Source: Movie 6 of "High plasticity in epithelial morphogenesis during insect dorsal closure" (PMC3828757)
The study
Late in embryogenesis the epidermal flanks meet at the dorsal midline and replace the extraembryonic tissue covering the yolk. Wild-type beetles have two such tissues, the serosa and the amnion. The authors compare wild type with embryos from mothers injected with Tc-zen1 dsRNA, which lack serosal identity and have the amnion as their only extraembryonic tissue.

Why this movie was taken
It is the untracked dorsal view of one Tc-zen1 RNAi embryo, for comparison with wild type. A transgene expresses nuclear GFP ubiquitously (greyscale); closely packed epidermal nuclei are easier to detect than the weaker amniotic nuclei. The vitelline membrane is autofluorescent. Single panel, anterior left. Each frame is a maximum-intensity projection (5 µm steps, 50 µm stack) taken at 25°C, every 5 min for the first 530 min, then every 10 min. The printed clock runs from 0 to 1170 min. Scale bar 100 µm.

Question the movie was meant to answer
Without a serosa, how do the amnion and the epidermal flanks move over the dorsal side, and does the dorsal side close?

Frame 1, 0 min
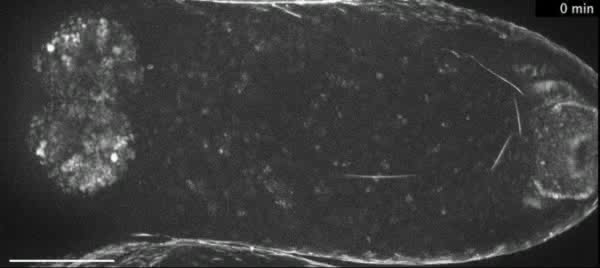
This *Tribolium* embryo is approaching dorsal closure, with its back still formed by extraembryonic tissue over yolk. In wild type, serosa encloses the egg and amnion lines the ventral side of the embryo. Late in embryogenesis the two rupture and fold back, and the contracting serosa draws the amnion over the yolk before both are internalised as the flanks meet at the midline. Loss of Tc-zen1 shifts anterior blastoderm from serosal to amniotic and head fate, so amnion alone covers the yolk dorsally from the start, with no serosa to rupture or pull. The experiment asks whether the amnion and flanks can still close the back.

Here the dorsal side is wide open. Sparse, faint nuclei lie scattered over the yolk, as expected for a thin, stretched amnion; the study's own tracked version of this movie follows many of them as amnion, although some could be yolk nuclei. At the anterior, two densely nucleated lobes are probably the head lobes; their few very bright spots might be condensed, dying nuclei, but one frame cannot show this. At the posterior pole, compact tissue is probably the abdominal tip curled onto the dorsal side. This need not mean incomplete germband retraction, which in *Tribolium* precedes extraembryonic withdrawal (PMC4117572): other knockdown embryos at the withdrawal stage hold the abdomen in a similar curl. No flank epidermis is clearly visible across the back; the bright rim and thin streaks are largely autofluorescent vitelline membrane.

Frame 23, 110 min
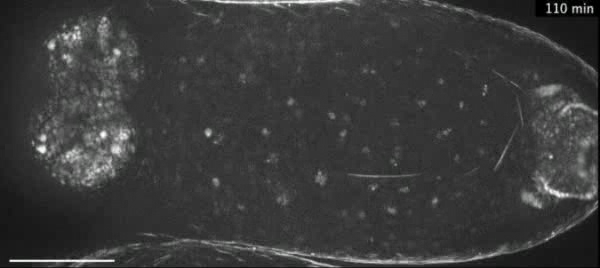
The back stays open, and no epidermal flanks have advanced over the yolk, but its cover is not still. By 45 min most nuclei over the rear half of the yolk shift about 10 µm tailward, together with the abdominal tip, while the head lobes and the nuclei behind them move much less. The eggshell also settles a few micrometres that way, so only part of this is movement of tissue. The shift then stops, and the rearmost nuclei turn back headward by up to about 10–15 µm before 110 min. That turn could be the first pull within the amnion, or yolk flowing back beneath it; the cover as a whole is not yet drawing together. The scattered nuclei also become brighter and easier to resolve from about 30 min onward. The brightening could reflect GFP build-up or nuclei rising into the imaged depth. Several signals are irregular clusters rather than single smooth nuclei, so some may be yolk nuclei near the surface.

The head lobes keep their size and position. Their bright round spots vary in intensity, but several persist for most of the interval, too long for mitotic figures; condensed dying cells remain possible but unproven. The abdominal tip stays on the dorsal side, ending close to where it began, so the body is not yet uncurling.

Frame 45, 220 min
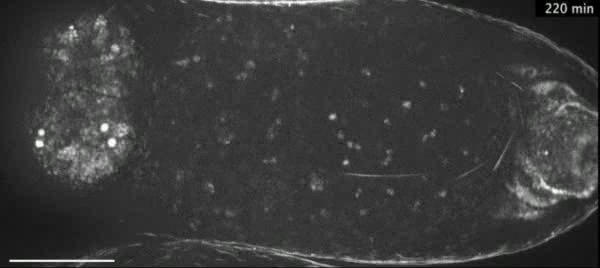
The amnion's rear half is being drawn headward while its front half stays put, so the cover is shortening along the body without narrowing. Nuclei over the rear third of the yolk move about 10–15 µm toward the head and those behind the head lobes show no net movement. The rear nuclei therefore leave the abdomen and crowd slightly toward mid-length. Such a coherent, graded movement fits contraction or folding of the amnion, though yolk could carry some nuclei. Single nuclei also change independently: one near the head fades by 130 min, while another, further back, becomes bright and round by 165 min and dims by 220 min. That is long for mitosis, so condensation or movement in depth is likelier.

The densely nucleated tissue on both sides of the abdominal tip is also spreading. It is probably posterior epidermal flank, since amniotic nuclei are sparser and weaker. On one side it lengthens steadily from about 130 min into a curved band reaching headward, with fainter tissue appearing lateral to it by 185 min; the other side expands less. Flank tissue may be rising around the yolk into the imaged depth rather than growing. The tip itself barely shifts. The head lobes stay in place, and their persistent bright bodies could still be dying cells.

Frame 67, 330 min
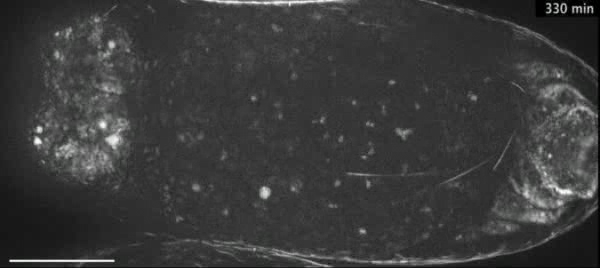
The headward movement of the amnion speeds up and spreads forward. Nuclei over the rear half and the middle of the yolk move mostly 10–25 µm toward the head, while those just behind the head lobes still barely move, so the cover keeps shortening toward its front. A bulge of amnion-covered yolk travelling headward would produce this pattern, and a brightfield side view of another Tc-zen1 RNAi embryo shows such a bulge shrinking headward; depth is not recorded here. Nuclei still do not converge on the midline, so the opening is not narrowing.

The posterior flank epidermis keeps expanding onto the dorsal side. On the side that led earlier, its faint outer tissue thickens and lengthens slowly headward, while the opposite flank changes less. Dense nuclei also become easier to resolve along both margins of the abdominal tip, probably as tissue there moves into the imaged depth. The tip itself edges only about 5–7 µm poleward.

Nuclei also change one by one: a posterior cluster brightens around 255–295 min and then fades, while a round body about 10 µm wide appears by 295 min and persists. That body is too large for a typical condensed dying nucleus, but it matches the roughly 76 µm² area of extraembryonic nuclei after strong Tc-zen1 knockdown (PMC11274815), so it could be an amniotic or a yolk nucleus rising into view. The head lobes remain in place, with no sign of being drawn backward over the yolk.

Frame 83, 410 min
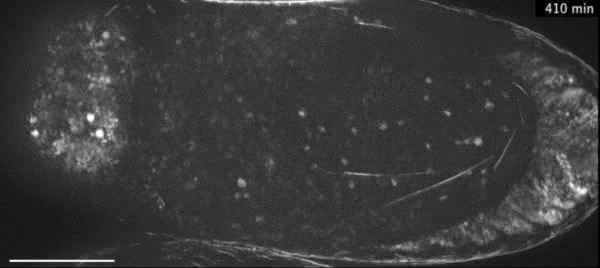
The embryo is starting to uncurl while its amnion surges headward. The abdomen withdraws over the posterior pole, slowly at first and most rapidly after about 395 min, taking its dense rows of nuclei roughly 15–25 µm poleward. This is probably the ventral flexure that accompanies amniotic withdrawal in such embryos, rather than germband retraction, which in *Tribolium* comes earlier (PMC4117572). Flank epidermis lengthens headward at the same time, mostly from 355 min and by about 90 µm on the leading side, where its furrows suggest segments. Tip and flanks now form one smooth, concave border around the yolk. The flank probably rolls up from the side into the imaged depth as the embryo straightens, rather than growing this fast.

The dorsal opening is not closing. Nuclei from just behind the head to beyond mid-length now move about 15–25 µm headward, the large round body among them, while the rearmost nuclei turn and follow the abdomen 5–15 µm poleward. The headward wave has therefore reached the front, and the cover parts only near its rear. Because the middle moves faster than the head lobes, which shift forward less than 10 µm, the front is being crowded rather than stretched. A travelling amniotic bulge explains this better than passive stretch between head and abdomen; movement of yolk nuclei could contribute.

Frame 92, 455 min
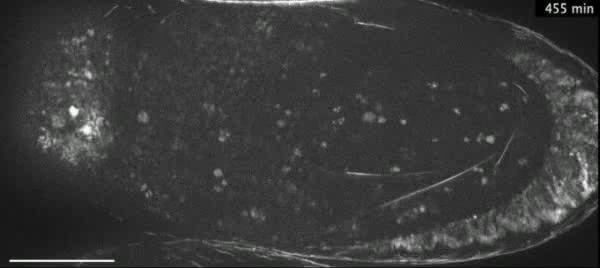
The embryo continues to uncurl at both ends, so its back gets longer rather than closing, and the amnion's headward wave now runs up behind the head. The abdominal border withdraws steadily, by about 15 µm. The head lobes and their bright bodies shift 12–16 µm toward the anterior pole and dim at their front edge, where two bodies vanish by 425 min. The head is probably rolling around the pole, out of the imaged depth.

Nuclei over the front half of the yolk move fastest, about 20–30 µm headward and so farther than the head itself; the large round body moves about 20 µm. Nuclei near mid-length move about 10 µm or less, and the far-posterior ones go about 10 µm poleward. The cover is thus stretched behind the wave and crowded ahead of it, which passive stretching between head and abdomen would not do. Contraction of the anterior amnion, or its bulge of yolk travelling headward, could. More nuclei and clusters become visible, including a round body near the head and another mid-dorsally, probably rising into view rather than dividing.

The leading flank creeps headward, but its opposite slips slightly poleward; neither converges on the midline.

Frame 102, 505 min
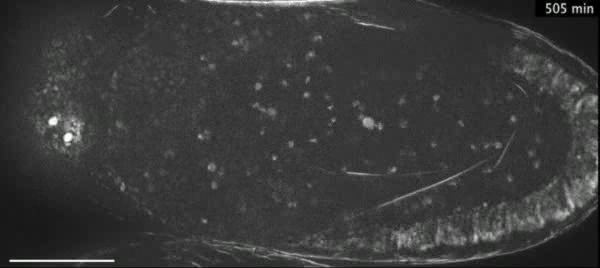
Uncurling is still lengthening the embryo and stretching its back. The abdominal border withdraws steadily by nearly 20 µm, while the head's two persistent bright bodies move about 20 µm anteriorly, as most of the surrounding head tissue rolls out of view.

The headward wave has passed the middle of the cover and now affects only its front. Nuclei just behind the head still move forward about 20 µm, those a third of the way back only a few micrometres, a mid-dorsal large round body hardly at all, and far-posterior ones 5–10 µm poleward. This body is distinct from the one that drifted headward earlier, which lies closer to the head. The front nuclei now keep pace with the head rather than outrunning it, so passive stretching is the simplest explanation for this interval, with no contraction closing the opening.

By 490 min a faint patch of small, evenly packed nuclei appears behind the head, where the wave arrives. It may be amnion gathered there, or anterior epidermis, which would leave the larger scattered bodies as candidates for yolk nuclei.

The leading flank is more sharply furrowed across its width, and its edge rises perhaps 10 µm over the yolk; the opposite flank does not match it. The head bodies' smooth, long-lived form is compatible with cleared cell debris, but unproven.

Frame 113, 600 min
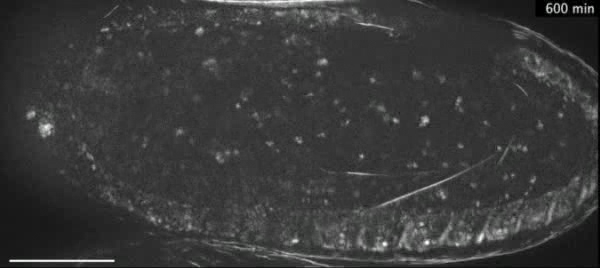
The flanks are now rising around the yolk on both sides, and its cover begins to narrow while still lengthening. On the leading side, a separate anterior strip resolves from about 530–540 min and joins the abdominal flank by 600 min, making one band nearly to the head. The opposite anterior flank emerges from about 540 min but leaves a gap before the abdomen. Tissue appearing in place favours existing epidermis rolling into the imaged depth over headward growth.

Just behind the head, the patch of small nuclei opens into a ring around a smooth centre. The ring shrinks from roughly 60 µm across at 530 min to 25–30 µm at 570 min, shifts about 20 µm headward and is barely traceable by 600 min. This could be the amniotic bulge flattening where its headward movement ends. The amnion's dorsal organ, the hollow structure in which it degenerates, also comes to lie behind the head (PMC4786423); neither identity is shown here.

The abdominal border withdraws almost out of view over the posterior pole and the head bodies move about 20 µm forward, where they dim and look granular. A third of the way back, nuclei from both sides shift some 15–20 µm toward the midline, a clear transverse convergence. Amniotic contraction or inward-moving flanks squeezing the yolk could cause it. The mid-dorsal large body moves about 20 µm tailward, then fades, as do its rear neighbours, so the stretch's neutral point now lies nearer the head. The back remains wide open.

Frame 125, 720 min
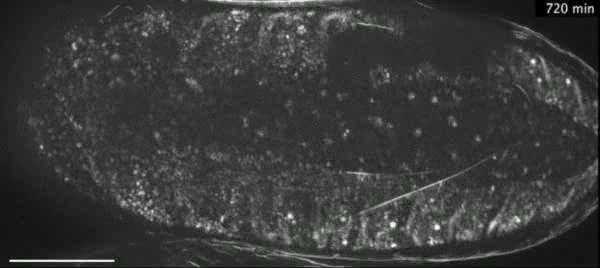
Dorsal closure proper is now under way: both epidermal flanks climb over the yolk and roughly halve the opening's width a third to midway back, from about 160 to 80 µm. Each edge there advances about 40 µm, while the abdominal flank lags. Its bright, segmentally repeated bodies, possibly oenocyte nuclei, ride about 15 µm dorsally, so the flank moves as a sheet rather than only extending its edge.

Densely nucleated tissue also appears around the anterior end as the persistent head bodies fade, so the opening is now bordered there as well. On the lagging side, a row of nuclei emerges by 720 min beside the dark stretch I called a gap; flank is probably continuous there but hidden from the imaged depth.

Posterior nuclei over the yolk near this flank move 15–20 µm inward, but a cluster beside the leading flank barely moves as the edge reaches it. Between 660 and 720 min most nuclei over the yolk at mid-length also turn headward, by about 5 µm, ending the tailward drift of the previous interval. Amniotic contraction may contribute to both movements. Where the epidermal edge overtakes nuclei, it is probably sliding over amnion already sinking beneath it, or over yolk nuclei.

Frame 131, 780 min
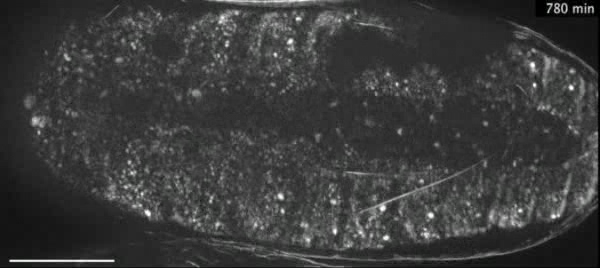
Dorsal closure is advancing quickly. The opening narrows most along the anterior half, from about 70–80 to 35 µm a third of the way back, while the abdominal opening stays wider. On the leading side the epidermis now forms a continuous dense sheet, and its bright segmental bodies move about 10–18 µm dorsally and 6–10 µm headward, so the whole flank is displaced. On the lagging side, the row of nuclei thickens into a broad patch, supporting continuous flank across the dark stretch.

The abdomen's end reappears around the posterior pole, reversing its earlier disappearance and bordering the opening there too. Two round bright bodies emerge at the anterior pole from about 740–760 min, perhaps head bodies rolling back into view.

Some posterior nuclei over the yolk drift 15–25 µm headward, farther than nearby flank. The study's tracked version follows several of these as amnion, so the amnion is probably being drawn lengthwise beneath or ahead of the epidermis. That is the direction of its later dorsal organ, which lies anterior and medial in serosa-less embryos (PMC4786423). Yolk flow could carry some nuclei the same way. Fewer nuclei remain visible as epidermis covers the yolk. The midline is still unsealed.

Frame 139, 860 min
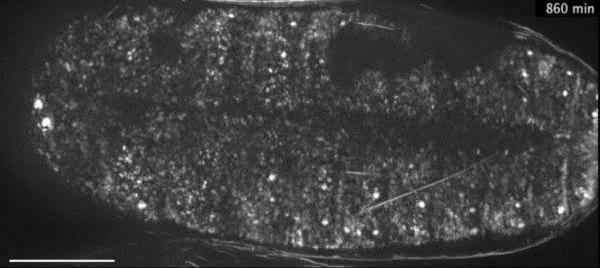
Dorsal closure is now nearly complete anteriorly, and the remaining opening lies over the abdomen. A third of the way back, a seam of only about 10 µm separates the flanks. Along the abdomen the opening falls from roughly 60 to 35 µm. Segmental bodies on both flanks move about 10–18 µm dorsally, so whole sheets still converge. The lagging flank has caught up and its abdominal patches merge into a continuous border, supporting hidden epidermis lateral to them.

The abdominal end creeps about 20 µm headward over the open end, so the opening shrinks from its tail as well as from its head. Two bright bodies at the anterior pole sharpen and shift about 8 µm tailward. Both ends are thus being drawn onto the back, the reverse of the earlier stretch. The last nuclei over the abdominal yolk still move headward by up to 15–18 µm, ahead of flank moving 7–10 µm, which fits an amnion shortening along the body. Contraction of the amnion or of the epidermal margins could draw the ends in; neither is resolved.

Most nuclei over the yolk fade by about 830 min, some within the still-open area, so epidermal cover alone cannot explain their loss. They have probably sunk out of the imaged depth as amnion is internalised, possibly along with yolk nuclei.

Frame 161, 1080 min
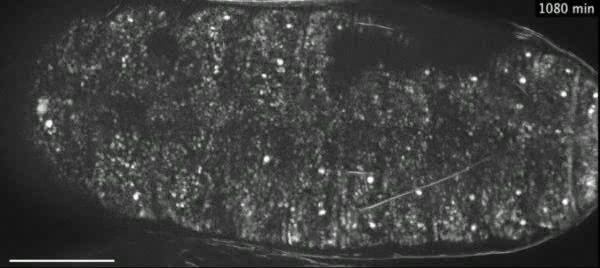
The flanks now meet along almost the whole back, so dorsal closure is essentially complete without a serosa. The anterior gap is filled by about 930 min, and the abdominal opening then shrinks from both its head and tail ends. By 1010–1040 min small, closely packed nuclei bridge most of mid-abdomen, leaving only a dim median strip; whether cells have fused there cannot be resolved in this projection.

Segmental bodies on the leading flank still ride 8–17 µm dorsally, at roughly half the earlier speed after about 1010 min, as expected when opposing sheets meet and resist each other. Those on the other flank move less, though several emerge along its abdominal border. Segmental furrows sharpen toward the midline, suggesting that the joined epidermis is taking on its segmented form.

No distinct amniotic remnant is visible on the surface, consistent with internalisation beneath the epidermis. Amniotic pull and epidermal force remain inseparable here.

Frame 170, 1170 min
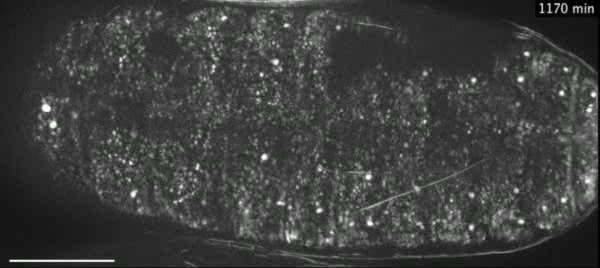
Dorsal closure has reached its end state: the epidermis covers the back and holds together, with no reopening along the dim median strip. The leading flank's segmental bodies move only about 2–3 µm further dorsally and those opposite barely converge, as expected once the sheets have met. The body still shortens slightly: bodies in the anterior trunk creep 2–4 µm headward while the anterior-pole pair shifts about 4 µm tailward.

The anterior tissue also moves briefly. At 1160 min the head bodies and nearby flank nuclei are smeared or doubled, while posterior nuclei stay sharp, and by 1170 min they are back in place. Such local displacement during a stack argues against whole-embryo drift and could be an early muscle twitch, though muscle is not labelled.

This embryo therefore closes its back without a serosa. Amnion and epidermis are sufficient here, but their separate forces, the amnion's fate and cell fusion at the midline remain unresolved.

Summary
In this serosa-less embryo, the amnion, presumed from the RNAi, covers the dorsal yolk until the epidermal flanks replace it. The back stays open for about 500 min, but its cover is moving. After a brief tailward shift by 45 min, nuclei over the rear half of the yolk drift headward from about 110 min, and this movement spreads forward until it runs up behind the head at 410–455 min. From about 330 min, and clearly by 410 min, the embryo also uncurls: head and abdomen retreat toward opposite poles until about 600 min, probably the ventral flexure of this stage rather than germband retraction. A patch of small nuclei behind the head becomes a ring that shrinks away between about 530 and 600 min.

From about 530 to 600 min both flanks roll up around the yolk. By 720 min they have roughly halved the anterior opening, from about 160 to 80 µm, and by 860 min only about 10 µm separates them there. Both body ends now move back onto the dorsal side. The abdominal opening shrinks last, from both its ends. By 1080 min epidermis covers essentially the whole back, and at 1170 min it remains intact. Segmental bodies riding dorsally show that whole flanks move; amniotic contraction, epidermal force or both could drive this.

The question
The movie answers this partly. It shows clearly that the back closes: the yolk is open at 505 min, bordered by converging flanks at 780 min, and covered at 1080 and 1170 min. The flanks move as sheets, first by rolling up laterally and then by converging, with the anterior half leading.

The amnion's movement is visible through its scattered nuclei, many of which the study's tracked version marks as amnion. They move headward as a wave (110–455 min), stretch apart between the body ends (to about 600 min), converge on the midline by 600 min and draw headward again during closure. The first wave fits a bulge of amnion-covered yolk migrating headward, which a side view of another such embryo shows, but this projection does not record its height. Loss of most nuclei by 830 min fits internalisation without showing it. Midline fusion is unresolved. A wild-type dorsal view shows the serosa contracting to a shrinking central patch that disappears; that step is missing here, yet the flanks still close.

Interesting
First, the amnion's headward wave outruns the head at 410–455 min, crowding its front while stretching its rear, so passive pulling by the retreating body ends cannot be the whole cause. Active amniotic contraction or folding is likely, with moderate confidence. Laser cuts across the cover ahead of and behind the wave, measuring recoil in both directions, would test it.

Second, the ring behind the head forms where the wave ends and shrinks from roughly 60 to below 30 µm in about 40 min. It could be the bulge flattening or an early amniotic dorsal organ, which in other work ends up behind the head (PMC4786423); the shrinkage is well supported, the identity is a guess. Membrane, actin and amnion-specific markers with deeper, faster imaging would settle this, and would also separate amniotic from yolk nuclei among the largest bodies and clusters.

Third, bright bodies repeat along the segments and move with the flanks from 720 min. Similar bodies dot wild-type flanks, so they are not caused by the knockdown. They could be oenocytes; the pattern is convincing, their identity only a guess. Oenocyte-marker staining would identify them, and cell-death staining would test the alternative of condensed nuclei.

